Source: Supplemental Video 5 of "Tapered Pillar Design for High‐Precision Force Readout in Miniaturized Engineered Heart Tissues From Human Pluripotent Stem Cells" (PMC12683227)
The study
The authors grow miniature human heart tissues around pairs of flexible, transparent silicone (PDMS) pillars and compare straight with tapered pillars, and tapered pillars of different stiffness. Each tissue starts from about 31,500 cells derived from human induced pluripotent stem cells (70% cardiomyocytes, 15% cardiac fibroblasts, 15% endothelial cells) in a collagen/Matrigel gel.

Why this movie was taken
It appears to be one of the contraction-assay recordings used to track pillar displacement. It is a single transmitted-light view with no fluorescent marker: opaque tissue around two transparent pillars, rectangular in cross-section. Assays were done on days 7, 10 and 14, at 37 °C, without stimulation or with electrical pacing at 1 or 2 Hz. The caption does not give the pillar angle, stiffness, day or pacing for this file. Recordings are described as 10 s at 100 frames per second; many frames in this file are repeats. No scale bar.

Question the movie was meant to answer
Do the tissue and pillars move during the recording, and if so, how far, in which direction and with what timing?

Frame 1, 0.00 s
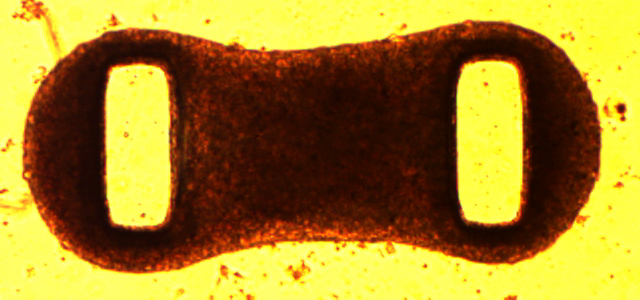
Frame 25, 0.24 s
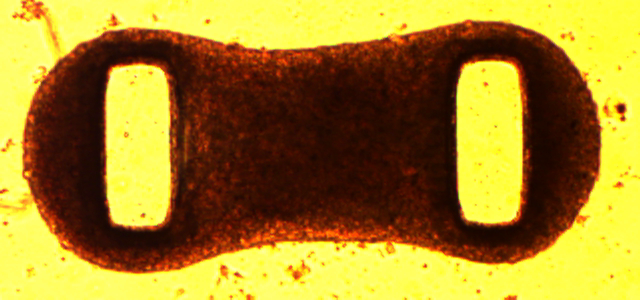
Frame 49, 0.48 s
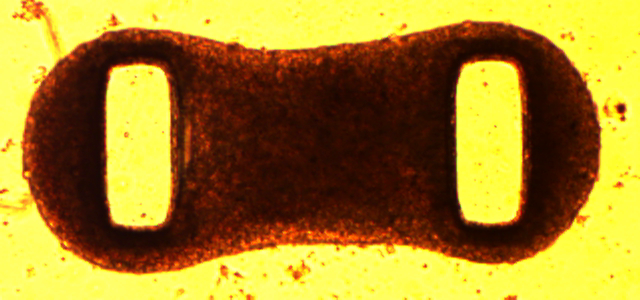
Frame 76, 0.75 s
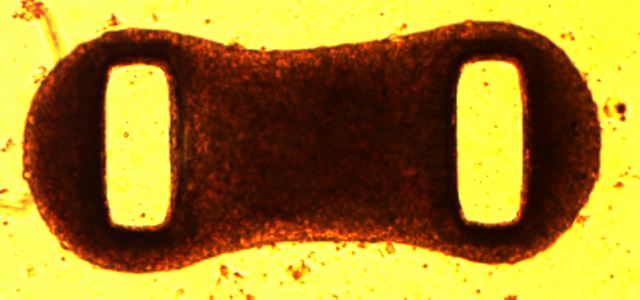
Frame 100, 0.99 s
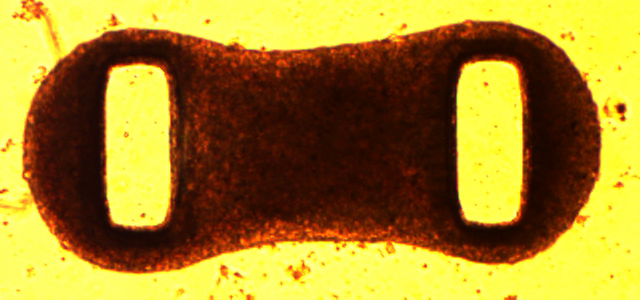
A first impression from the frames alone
Free edges move out of phase, so the tissue sways sideways within each beat. Seen, as measured in the notes: one edge bulges first, peaks near 0.28 s and partly falls back while the tissue is still shortening; the other starts later, travels about 1.2% of waist width and is still nearly full when the pillars have begun to recoil. Tissue in the middle shifts toward the later edge. Established: shortening of near-constant-volume muscle thickens it, but a uniform band should broaden on both sides together. Inference: either excitation crosses the waist with a delay, or one side has stronger or more myocytes and the band bends as it pulls. The partial fall-back of the first edge before peak pull suggests that the later side drags the midline over.

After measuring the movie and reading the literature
Heart tissue sways sideways within each paced beat
In every beat this miniature heart tissue first shifts slightly toward one long edge and then swings further toward the other as it shortens; three of five sister tissues show a similar early swing that mostly just returns to the middle, and two do not.

The cause cannot be settled from these files: there is no voltage or calcium signal, no electrode map and no spontaneous-beat control. The motion itself is clear.

The tissue beats at 1.0 Hz, so it is probably paced (inference). In each beat the upper free edge bulges 0.99 px by 0.28 s, then sinks back while the pillars are still being drawn together. The lower edge is first pulled slightly in, then travels 2.5 px out, 1.3% of waist width, and is nearly full when the pillars have begun to recoil. The edges are 95 ms apart with SD 1 ms in 9 of 9 beats; debris and pillars move far less. Drift or noise would not do this.

Total widening here keeps time with shortening, so this is normal thickening plus a sideways sway: 0.4 px up, then 0.9 px down. That agreement is not general; in four of the six movies the two differ by 14-44 ms. The sway is wider than first described, because the end caps beyond both pillars join in.

Three of five other movies (3, 7, 8) repeat the early sway, toward the lower edge, in every beat. There the midline mainly comes back to rest by peak pull, with a small later overshoot; the large swing across is seen only in Video 5. Video 4 is almost symmetric and Video 6 shifts one way.

In Video 5, interior bands clear of the edges shorten in order, the upper 26 ms earlier at onset and 46 ms at half-rise; Videos 4 and 6 show almost no difference. This favours uneven timing of contraction. Yet Video 7 has the same order and opposite sway, Video 8 is weak and Video 3 flips with threshold. So only one of four swaying tissues clearly fits the simple rule, and sway direction should not be read as activation order. Conduction alone would need about 0.5-0.9 cm/s on an inferred scale, far below longitudinal speeds of 21-39 cm/s in another engineered heart tissue, though transverse speed here is unknown. Pacing geometry, roll through the focal plane and uneven attachment remain untested.

The paper reports pillar-derived force, speed, tension and work; I found no sideways motion in the text read or in Figures 1 and 3-6 or Supplementary Figures 2-3. The nearest known paper, PMC13492994, already finds lateral deformation as the second main mode at peak contraction in 670 microbundles. What is left as new is the order of events within the beat, in a small set from one laboratory.

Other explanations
1. Conduction delay across the waist as sole cause, ~12%. For: Video 5 interior order. Against: scale inferred from 850 um pillar spacing over ~347 px (~2.4 um/px) makes the lag ~0.5-0.9 cm/s; another EHT conducts longitudinally at ~39 cm/s, 21 cm/s at fastest pacing, and one arrhythmic recording 1.6-0.7 cm/s (PMC13710728). Transverse speed here unknown; Video 7 direction contradicts. Not excluded.
2. Pacing field exciting one edge first, ~8% as sole cause. Bipolar 10 ms pulses could give a lead of order 10 ms (inference); edge lags are 95-158 ms. Electrode axis not given; untested.
3. Roll or out-of-plane motion, ~12%. For: caps and waist move together; one focal plane. Against: pure roll would not carry both silhouette edges the same way nor give the interior lag. Untested in depth.
4. Passive stiffness or adhesion asymmetry or edge straightening alone, ~7%. Edge concavity did not predict outward travel (12 edges, rho -0.48, p 0.12); stiffness and adhesion untested.
5. Drift, fluid kick or tracking artefact, ~1%: debris and pillars nearly still, beat SD of lag 1-3 ms.

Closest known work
Nearest: PMC13492994 (opened at keyword passages). 670 hiPSC cardiac microbundles; second principal component of peak-contraction displacement is 'principally governed by lateral deformation', with strain-peak asynchrony and synchrony measured. Same: sideways deformation and regional asynchrony are known. Left as new: the within-beat sequence, one edge out then back while the other follows, with end caps moving too. Not found in the passages read; I did not read the whole paper.
PMC10965069 (opened at keyword passages): full-field tracking 'consistently reveals heterogeneous contractile behavior'; no reversing sway in passages read.
PMC13710728 (opened at keyword passages): EHT conduction speeds; not sideways motion.
PMC11304080: pillar tracking, title and abstract opening only, not opened.

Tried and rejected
Waist-only bending: caps move too, 4 of 4 swaying tissues. Sway toward the first-shortening side as a rule: 1 of 4 clear, Video 7 contrary. Widening always in step with shortening: within 5 ms in only 2 of 6. Reversal as a full opposite swing in all: only Video 5. Concavity predicts travel: no. Edge-touching strain blocks not relied on (silhouette motion biases them). Video 3 interior vectors unreliable. Searches found no direct match.

